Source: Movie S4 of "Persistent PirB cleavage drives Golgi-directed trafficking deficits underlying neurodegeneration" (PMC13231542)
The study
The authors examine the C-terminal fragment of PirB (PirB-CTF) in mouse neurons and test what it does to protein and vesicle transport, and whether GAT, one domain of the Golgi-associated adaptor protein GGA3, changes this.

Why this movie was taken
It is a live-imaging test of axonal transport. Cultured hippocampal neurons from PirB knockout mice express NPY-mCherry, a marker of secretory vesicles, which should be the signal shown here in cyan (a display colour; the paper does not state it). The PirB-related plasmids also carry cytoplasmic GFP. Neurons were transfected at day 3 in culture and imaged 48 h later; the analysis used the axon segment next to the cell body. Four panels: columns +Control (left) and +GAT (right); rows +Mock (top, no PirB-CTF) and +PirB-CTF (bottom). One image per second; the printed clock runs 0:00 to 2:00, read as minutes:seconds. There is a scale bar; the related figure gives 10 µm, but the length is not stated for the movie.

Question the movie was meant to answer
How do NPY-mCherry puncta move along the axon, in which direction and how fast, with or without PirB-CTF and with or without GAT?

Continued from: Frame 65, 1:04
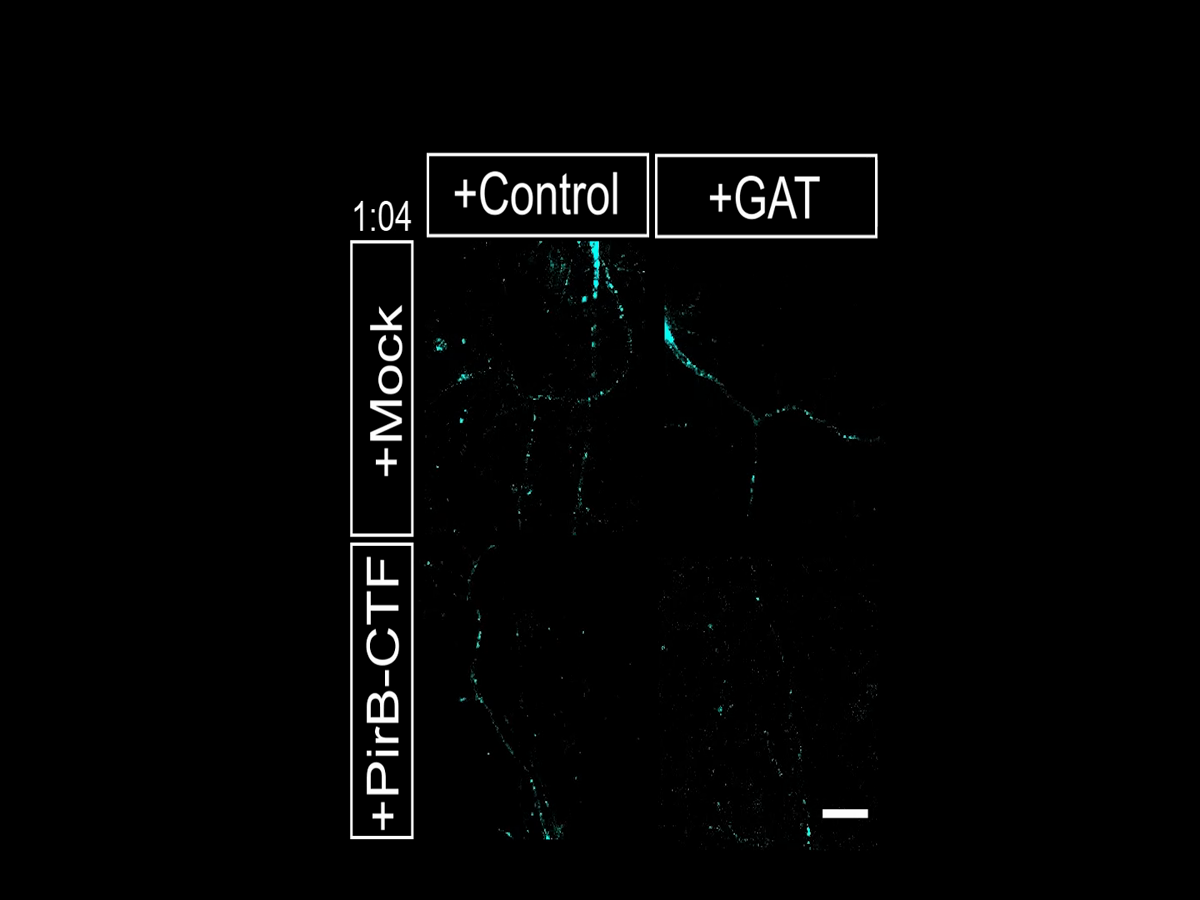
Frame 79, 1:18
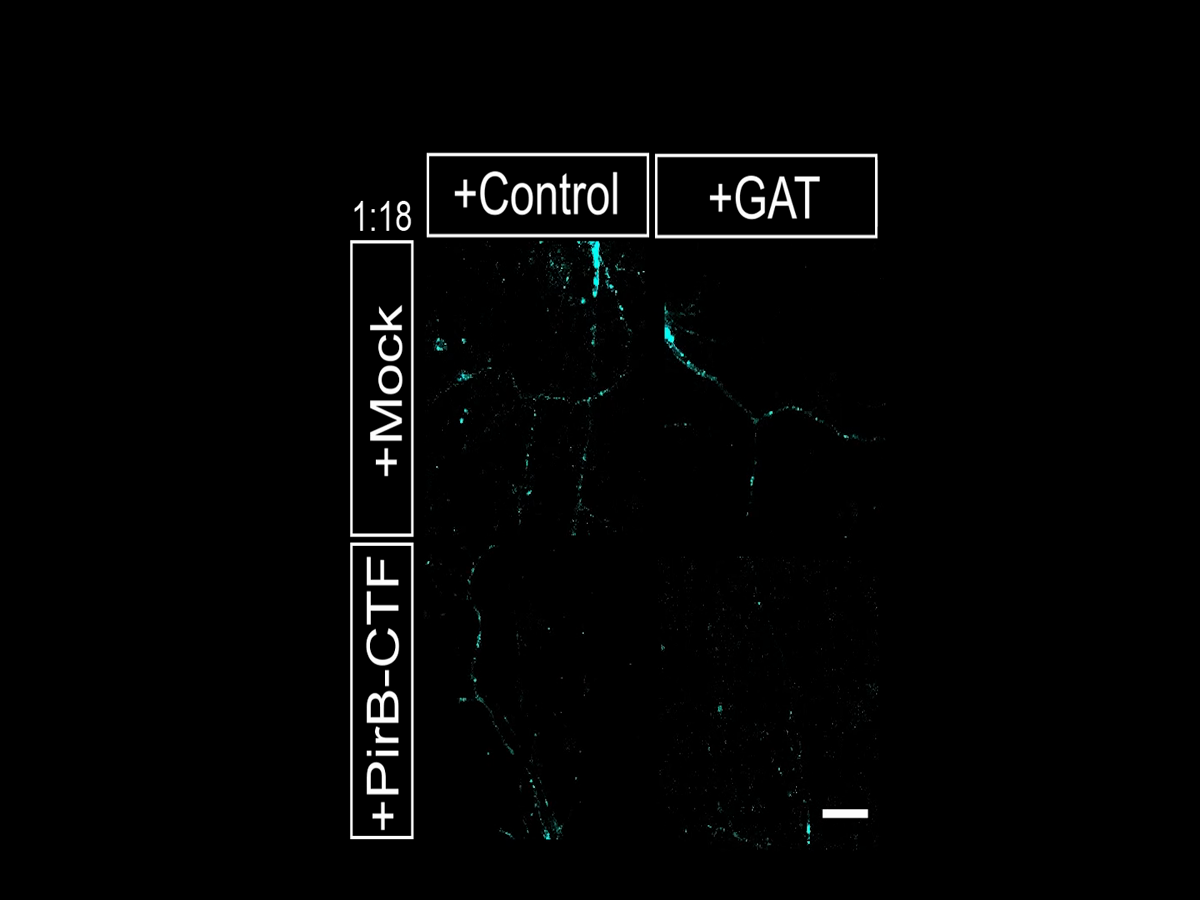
In the Mock+Control neuron, outward delivery continues along the chosen branch. The carrier that turned at the branch point descends about 8 µm farther, near 0.55 µm per second if the bar is 10 µm, passing parked puncta on the way. A second, fainter NPY-mCherry signal follows the same route around the loop at a similar pace, while the paused punctum there holds its place.

The PirB-CTF+GAT neuron holds its upper vesicle paused until about 1:13, and by 1:18 it lies just under 1 µm farther down. The lower vesicle gains nearly 3 µm before it too stops near 1:15, and another joins the low deposit, so that deposit receives moving cargo. Tethering or intermittent motor engagement could each produce these stops.

In PirB-CTF, the lower vesicle reaches the end of the visible process at about 1:16, and a second one begins to move near the upper end. In Mock+GAT, a vesicle from farther out in the descending branch closes on the parked punctum, and a fast one leaves through the outer branch. Long pauses appear in every condition and do not single out PirB-CTF.

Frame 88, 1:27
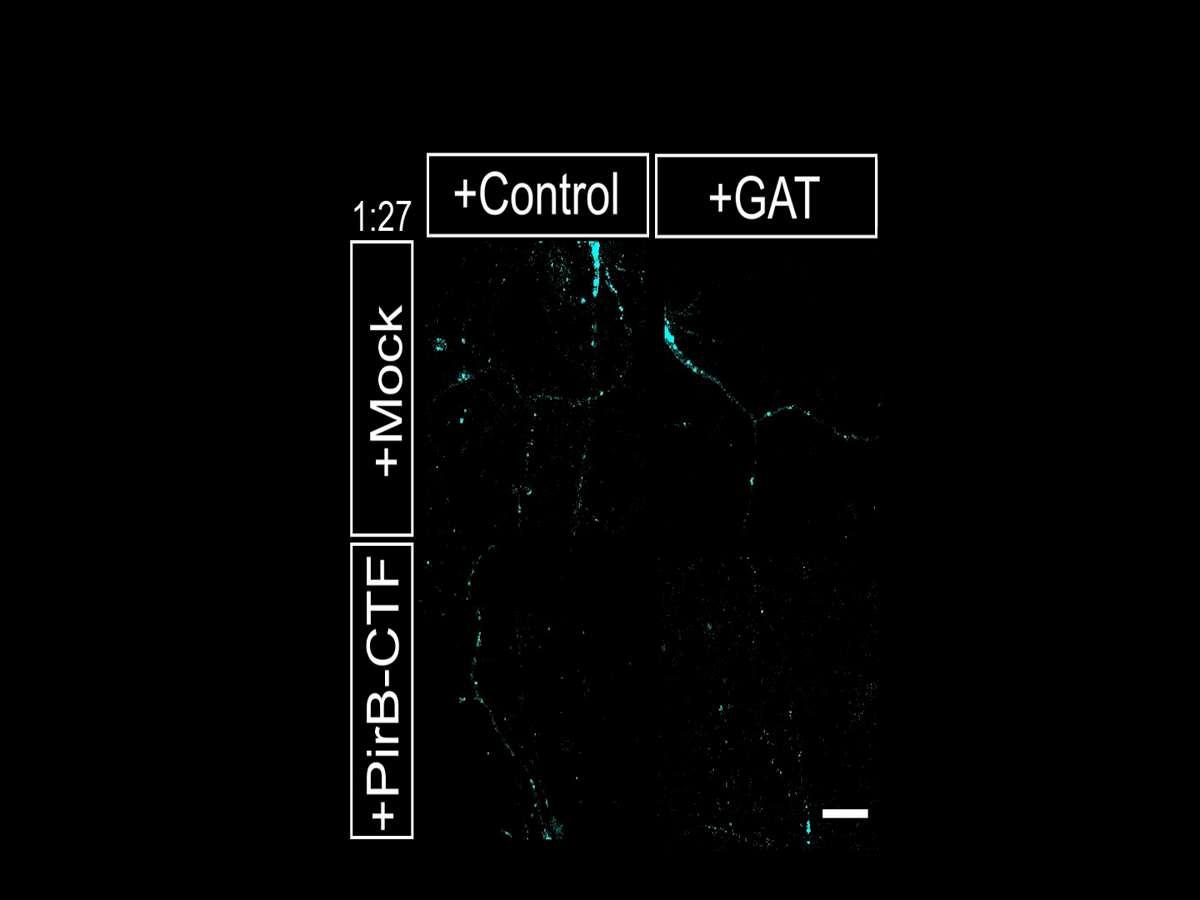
In the PirB-CTF+GAT neuron, motors move the upper vesicle again and then let it stop. The NPY-mCherry punctum gains a little over 1 µm in the same direction as before (if the bar is 10 µm), all by about 1:23. The interval averages near 0.15 µm per second, not unusual for a dense-core vesicle once pauses are counted: moving ones average about 0.2 µm per second in mouse hippocampal neurons (PMC4341531). Lower down, faint cargo starts to leave the deposit in the opposite direction, so this process probably carries traffic both ways.

In PirB-CTF, a bright vesicle below the bright stretch, parked until now, begins to creep toward the lower end, and one near the upper end gains about 2.5 µm the same way.

In Mock+Control, the leading carrier runs about 7 µm farther down its branch, and the fainter one behind it crosses the loop at nearly 0.9 µm per second. In Mock+GAT, the vesicle approaching the parked punctum in the descending branch merges with it. Moving cargo in all four neurons means that one slow vesicle cannot show whether PirB-CTF slows transport or GAT preserves it.

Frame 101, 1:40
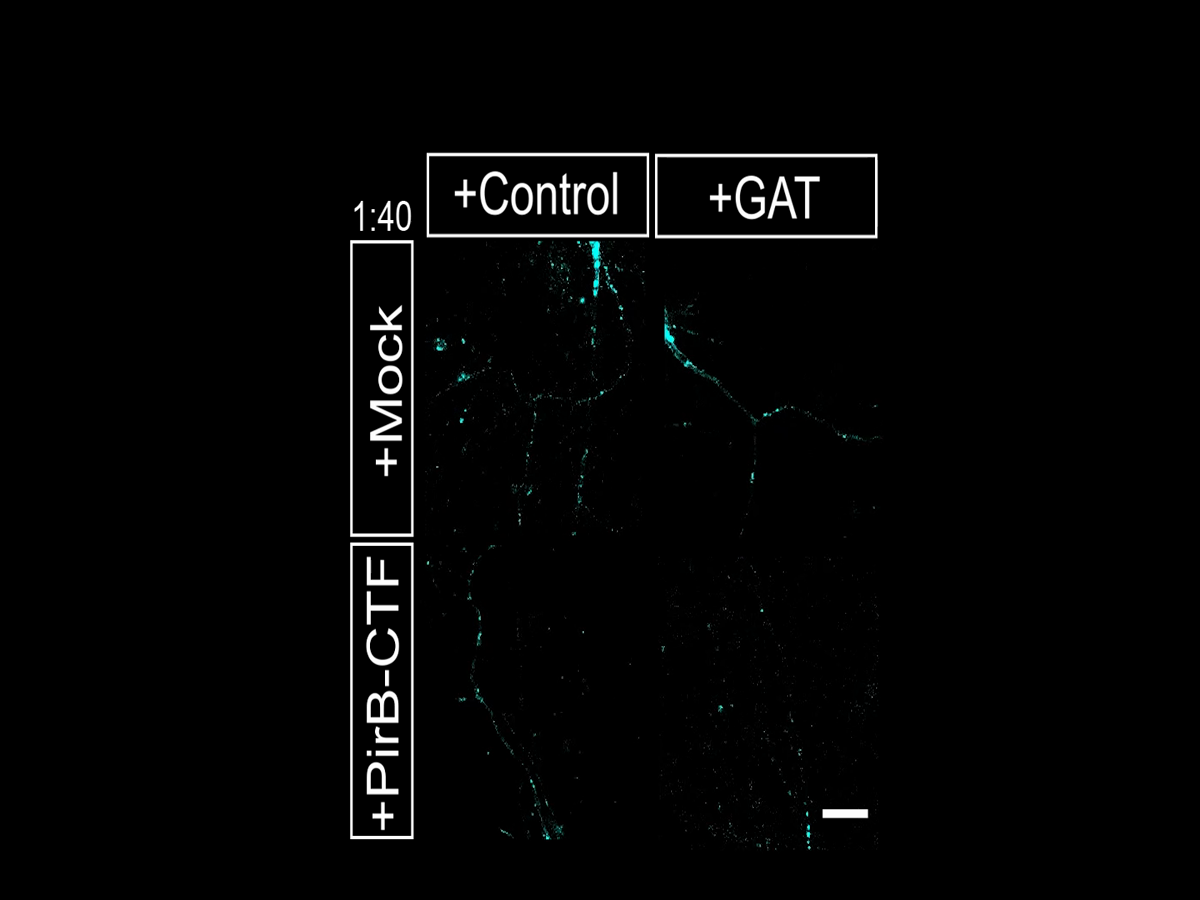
In the Mock+Control neuron, one outward delivery follows another along the same branch. The first NPY-mCherry carrier leaves the visible branch at about 1:30. The fainter second one reaches the branch point near 1:35 and turns the same way, so this branch receives repeated cargo.

In Mock+GAT, the two overlapping puncta in the descending branch separate again: the brighter sits about 1 µm closer to the fork by 1:40 (if the bar is 10 µm), while the other stays. If the bright end of the trunk is the cell body, that is inward, as a slow dynein-driven step would be. Because its neighbour holds still, drift of the process is unlikely.

In PirB-CTF+GAT, the upper vesicle remains paused. One punctum peels off the low deposit by about 1.5 µm and stops, and a fainter vesicle travels about 6 µm up the process, opposite to the upper vesicle's runs, near 0.5 µm per second. Two vesicles in PirB-CTF continue toward the lower end, gaining between 1 and 3 µm. Motion is present throughout, and the conditions remain hard to rank by eye.

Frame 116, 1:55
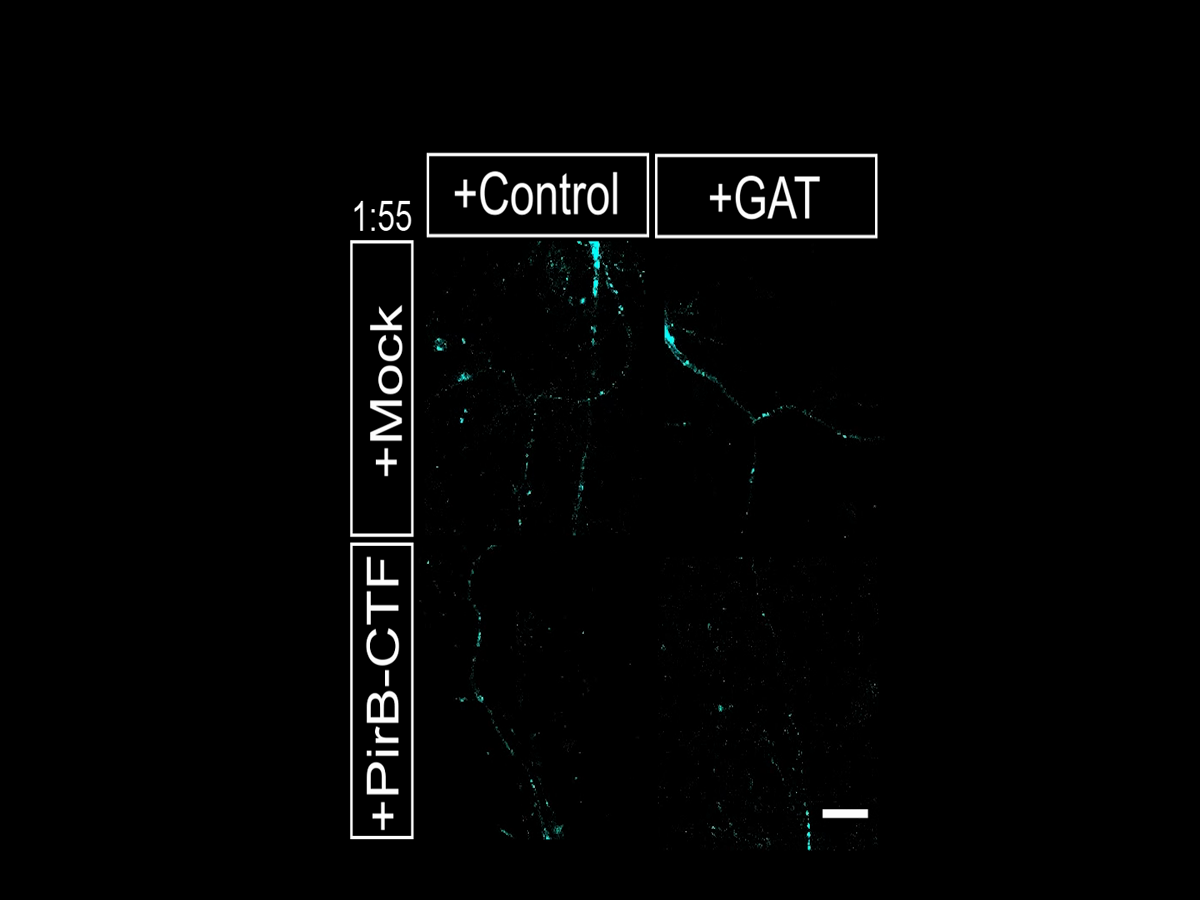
In the Mock+GAT neuron, the once-parked vesicle in the descending branch is carried slowly toward the fork. Its NPY-mCherry punctum gains nearly 1 µm (if the bar is 10 µm) while a neighbouring punctum behind it keeps its place, so the process itself is not drifting. If the bright trunk end is the cell body, this is inward movement, which fits dynein pulling toward microtubule minus ends, although a moving tether remains possible.

In Mock+Control, the second outward carrier descends about 8 µm along its branch, and a vesicle in the straight process gains about 5 µm away from the probable cell body, near 0.4 µm per second. Both supply distal parts of the cell.

In PirB-CTF+GAT, the upper vesicle creeps about 0.6 µm in its previous direction, the lower one moves about 2.5 µm the same way, and the fainter opposing vesicle can be followed until about 1:46. In PirB-CTF, two vesicles each advance nearly 2 µm toward the lower end at about 0.12 µm per second. Movement in all four panels does not show that GAT caused it.

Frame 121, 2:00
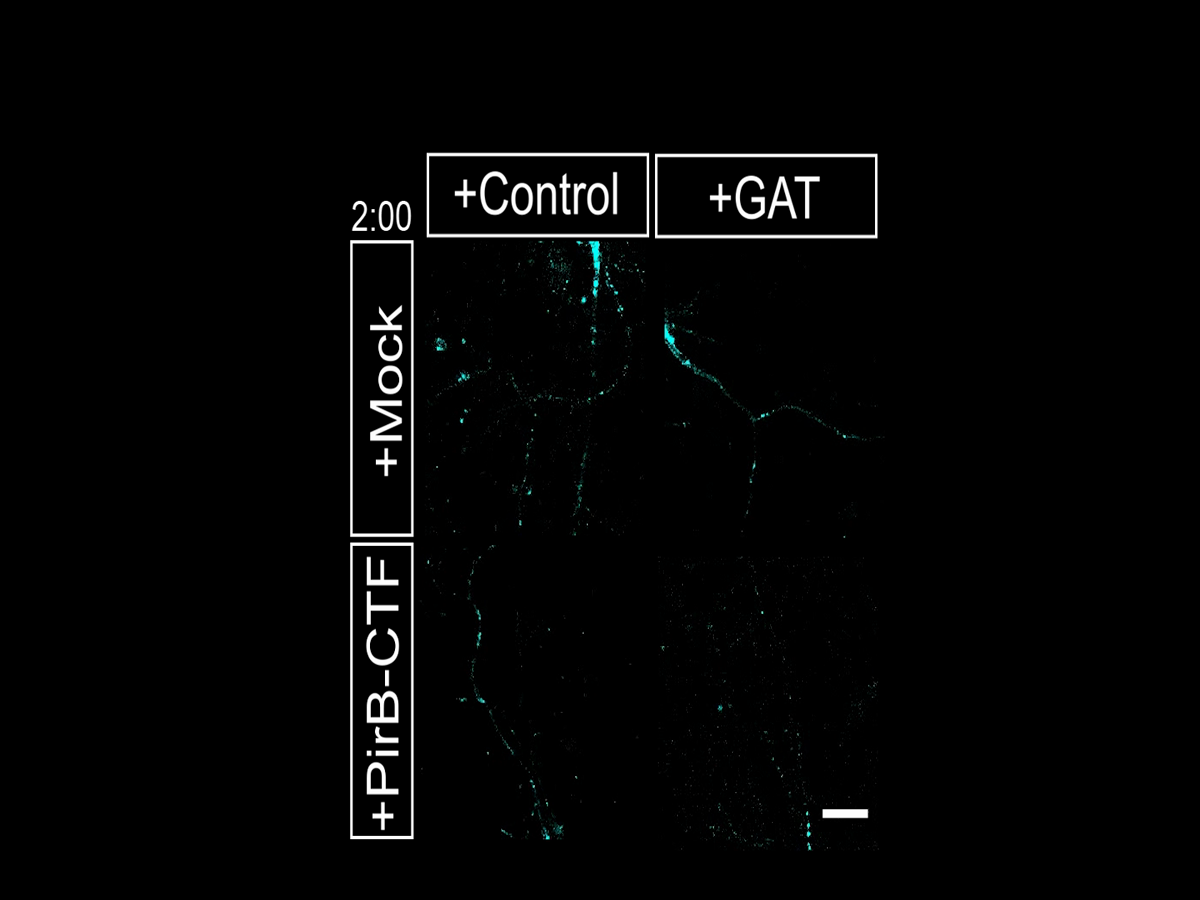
In the Mock+GAT neuron, the once-parked vesicle keeps moving back toward the fork. Its NPY-mCherry punctum gains about 0.5 µm in these five seconds (if the bar is 10 µm), or 0.1 µm per second, while its neighbour and the fork hold still. Since 1:27 its net progress is a little over 2 µm in one direction, which makes tether slack less likely. If the bright trunk end is the cell body, this is inward and probably dynein-driven, though slow.

In PirB-CTF+GAT, the upper vesicle makes no further progress. In PirB-CTF, two vesicles still creep toward the lower end, at 0.1 to 0.3 µm per second, while the rest of the bright stretch stays put.

Over two minutes, these neurons combine a parked pool with moving cargo in every condition: long outward deliveries in Mock+Control, slow inward and fast outward traffic in Mock+GAT, and slow, largely one-way runs in both PirB-CTF neurons. PirB-CTF alone therefore does not abolish transport here. Whether it slows transport, or GAT changes that, needs polarity-marked axons and kymographs from many neurons.

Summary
Hippocampal neurons package neuropeptide into secretory vesicles, which microtubule motors carry along axons. In other neurons, kinesins move them outward and dynein inward, with frequent pauses. Here NPY-mCherry marks the cargo, and all four neurons combine a parked pool with moving vesicles (distances assume a 10 µm bar and allow for the movie's vertical stretch):

- In Mock+Control, an elongated carrier leaves the cargo near the probable cell body at about 0:12, rounds the loop past two parked puncta, turns into the descending branch near 1:00 and leaves view by 1:30, at roughly 0.7 µm per second. A fainter one follows the same route from about 0:57, and smaller vesicles move inward.
- In Mock+GAT, bright cargo creeps toward the bright trunk end at 0.1–0.4 µm per second, while faint vesicles run the other way at about 1 µm per second.
- In PirB-CTF, four vesicles move toward the lower end at about 0.1–0.3 µm per second, including one crossing the lower process by 1:16 and one starting at 1:21.
- In PirB-CTF+GAT, three vesicles move down with pauses, and one moves up (1:24–1:46).

Interrupted motor activity probably explains these runs, but the motors are unlabelled.

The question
The movie answers this partly. Mock+Control shows mainly outward delivery (compare 0:20, 0:41 and 1:00), and Mock+GAT shows slow inward plus fast outward traffic. PirB-CTF alone moves vesicles slowly in one direction, so transport is not abolished. PirB-CTF+GAT moves most vesicles slowly one way, with one opposite run near 0.6 µm per second. Without a visible cell body, I cannot call these directions outward or inward. In the study's companion movie of PirB knockout neurons, where cell bodies are visible, slow bright cargo moves inward with or without PirB-CTF, so these slow runs may be inward too, but that is a guess. Fast runs were clear in both Mock neurons and not traced in PirB-CTF alone, which could fit impaired fast transport or simply a dim signal. With one neuron per condition, the movie cannot show that PirB-CTF slows transport or that GAT restores it.

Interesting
1. Mock+Control sends two successive carriers past parked vesicles and into the same branch (about 1:00 and 1:37). The route is fairly certain for the first, less so for the fainter second. Microtubule supply or motor choice at the branch point could steer them. Label growing microtubule ends together with NPY, and compare cargo entry into each branch.

2. Mock+GAT cargo slows beside the fork: a bright vesicle from the outer branch travels about 10 µm inward by 1:30, then nearly stops within 2 µm of the fork, and a second closes in behind it. Fast outward vesicles pass the same fork. The slowing is clear, capture is a guess. Photoactivate cargo in one branch while imaging microtubules and dynein.

3. The low deposit in PirB-CTF+GAT exchanges cargo: a vesicle joins it (1:08–1:18), a faint one leaves (from 1:24), and a punctum peels off by 1:34, leaving a short row at 2:00. This favours a loose vesicle cluster, although lysosomes holding acid-tolerant mCherry remain possible. Co-image LAMP1 and a pH-sensitive NPY reporter.

